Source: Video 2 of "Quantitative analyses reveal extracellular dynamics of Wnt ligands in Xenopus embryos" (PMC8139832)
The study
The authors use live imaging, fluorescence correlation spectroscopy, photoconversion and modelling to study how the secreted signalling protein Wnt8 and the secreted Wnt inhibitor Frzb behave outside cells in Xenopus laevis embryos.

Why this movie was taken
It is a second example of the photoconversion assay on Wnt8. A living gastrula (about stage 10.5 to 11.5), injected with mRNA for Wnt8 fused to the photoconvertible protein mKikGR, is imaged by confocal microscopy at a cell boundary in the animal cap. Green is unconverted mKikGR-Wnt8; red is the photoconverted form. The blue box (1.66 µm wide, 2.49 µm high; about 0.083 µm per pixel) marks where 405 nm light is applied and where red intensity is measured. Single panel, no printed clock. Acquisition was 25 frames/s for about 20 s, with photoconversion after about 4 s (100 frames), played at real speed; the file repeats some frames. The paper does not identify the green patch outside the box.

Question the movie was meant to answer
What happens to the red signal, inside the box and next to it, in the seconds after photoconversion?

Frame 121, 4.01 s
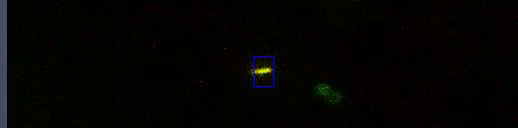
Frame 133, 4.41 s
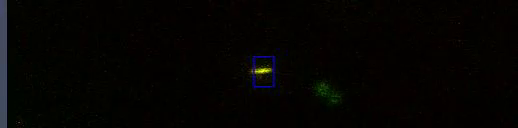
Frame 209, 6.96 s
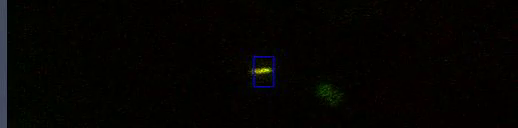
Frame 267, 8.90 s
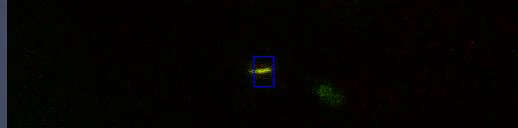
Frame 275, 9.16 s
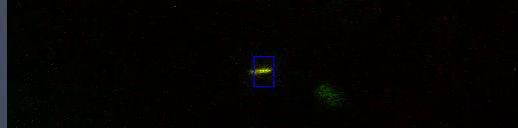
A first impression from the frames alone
Tagged and untagged Wnt8 on one patch decline at different rates, so escape would require hidden refilling. Seen in frames: the strip shifts from near-balanced mixed signal after the pulse toward untagged signal at the end. The notes put the tagged loss at about 60% and the untagged loss at about 30%. Established: conversion should not change how Wnt8 binds, so both forms should unbind at the same rate. Inference: if the tagged loss is real departure, about the same share of untagged Wnt8 also left. Fresh untagged ligand must then have replaced much of it, from a pool too dilute to see. The patch would be an exchanging store fed by mobile ligand, even though no net refilling is visible. The main alternative is that converted mKikGR bleaches or goes dark faster, in which case much of the apparent departure is photophysics. The earlier statement that the shift comes from tagged loss without visible refilling does not resolve this choice.

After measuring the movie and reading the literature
Tagged Wnt8 fades faster than untagged Wnt8
In both Wnt8 movies the colour-switched molecules on a patch faded faster than the unswitched ones; the authors' bleaching control accounts for about half or more of the fading, the rest fits the exchange of Wnt8 they propose, and refilling by fresh Wnt8 could not be proven from these movies.

Two tests this finding needs come first. Bleaching of red mKikGR on live or fixed Wnt8 cannot be measured here, and the refilling test that could be run did not settle the question.

Wnt8 sits on cell surfaces in clusters. The first reader saw that after part of one cluster was switched from green to red, red faded faster than green, and argued that hidden green ligand must refill it unless red simply bleaches.

The colour shift is seen in 2 of 2 Wnt8 movies. Over 16 s the main strip keeps 52% of its red (44% after removing green leak) and 85% of its green; red/green falls to 0.62 of its start, in Video 1 to 0.67 and in the one Frzb movie to 0.85. The reader's 60% and 30% are too high. Tissue drift moves the strip two pixels, but whole-strip sums and a same-object ratio remove drift and focus as causes.

Is it bleaching? The paper's control, fixed mKikGR-Frzb, loses 30% of red over the same scans. On that yardstick 42-51% of the main red loss, and 25-43% of Video 1's, lies beyond bleaching, depending on the leak correction. Corrected off-rates are 0.175 and 0.144 per second against the paper's 0.165. But the control is another protein, fixed; raw red/green in Video 1 is barely below what bleaching alone allows; and some unpulsed green regions jump about 10% after the pulse and relax. Departure is likely, not shown.

Is it refilled? The pulse is itself a bleach of green. Against an unpulsed patch the main strip rises from 0.66 to 0.74 of its original green; loss without replacement predicts 0.45, no movement 0.66, balanced exchange 0.77. The strip and patch ran level before the pulse (1.006). In Video 1 the box gains 11%, but six unpulsed puncta scatter by -17 to +7%, the box outlasted them already before the pulse and is partly saturated. Frzb and a cytoplasm reference show no gain. So loss without replacement is disfavoured, while exchange and a static cluster with resistant green are not separated.

The idea is not new. The authors conclude that bound Wnt8 exchanges with rare free ligand at steady state. EGFP-Wnt8 FRAP in Xenopus was fitted with adsorption-driven recovery (PMC4789793), and two-colour release and insertion is established (PMC8972040, PMC3630207). What remains is that I found no green time course in the source figures and passages. Plotting green for all 12 Wnt8 and 21 fixed records, against unpulsed puncta, would decide it.

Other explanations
1. Photophysics only (0.3): red mKikGR on live Wnt8 bleaches or goes dark faster than in fixed Frzb. For: the control is a different protein, formaldehyde-fixed and red only; red mKikGR has complex bleaching kinetics and blinks (PMC2592542); unpulsed green jumps after the pulse by 10% (main patch), 6% (Video 1 cytoplasm), 11% (two Frzb flanks), though only -1 to +3% in five of six Video 1 puncta (p0: +20%) and -2% in a distant Frzb region, then relaxes. Against: divergence is larger in 2 of 2 Wnt8 than 1 of 1 Frzb movies; fixed bleaching is too small. Three movies cannot establish a protein difference.
2. Departure without replacement: disfavoured. It predicts normalised green 0.45 (main) and 0.54 (Video 1); observed 0.74 and 0.78, and 0.69 with the least favourable Video 1 reference. This assumes the red departure is real.
3. No movement, with residual green a light-resistant or out-of-focus subset that bleaches less: not excluded; would mimic refilling.
4. Lateral drift or focus: drift adds a few per cent to in-box loss; neither changes red/green.
5. Endocytosis of the patch: would remove both colours alike; authors excluded records with vesicle uptake.
6. Green leak into red: makes raw red loss look smaller.
7. Green saturation: about 21 clipped pixels in the Video 1 box flatten its green trend; minor in the main movie.

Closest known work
PMC8139832 (opened, the source): same data; exchange concluded from red decay with a fixed bleaching control; green not analysed.
PMC4789793 (opened; nearest independent): FRAP of EGFP-Wnt8 in single intercellular spaces of Xenopus embryos, recovery fitted with diffusion-driven plus adsorption-driven terms, DE 0.08 µm²/s. Bleached Wnt8 zones refill; differs in bleaching ~7.5 µm zones rather than reading two colours on one patch.
PMC8972040 (opened): KikGR-myosin release (red) and insertion (green, normalised to unconverted area) together; same logic, hours not seconds.
PMC3630207 (opened): PIN2-Dendra2, same two-colour logic.
PMC2592542 (opened): mKikGR photophysics.
PMC5719454 (opened, keyword passages): Wnt8 on N-sulfo heparan sulfate clusters; keyword search found no FRAP or exchange passage.
PMC2872819 (opened): KikGR, slight red bleaching on long exposure.
Left as new: only the green channel read as an untested recovery signal in these Wnt8 records.

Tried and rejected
Against the reading: Frzb green closure 0% against L1 and R1 and -7% against TL; Video 1 cytoplasm 0%; Video 1 puncta 13-75%, with p0's interval touching zero. Null test: six unpulsed Video 1 puncta against each other give fold changes 0.83-1.07 and the box 1.11, so it ranks first of seven but only just; before the pulse the box already outlasted them by 0-6%.
Rejected measures: in-box sums (drift); baseline-subtracted red, kept 0.32 main, 0.41 Video 1, 0.54 Frzb (over-subtracts once green is converted; though it is nearer the paper's own normalisation, so comparison with the fixed 0.70 is not exactly like for like); punctum p3 as reference (fades to 0.72 by itself).
Red next to the main strip rises with the pulse to about 0.7-1.0 grey level and ends at 0.3-0.5 (per-10-frame SE 0.22): no lateral accumulation, so departing ligand was not seen arriving anywhere.

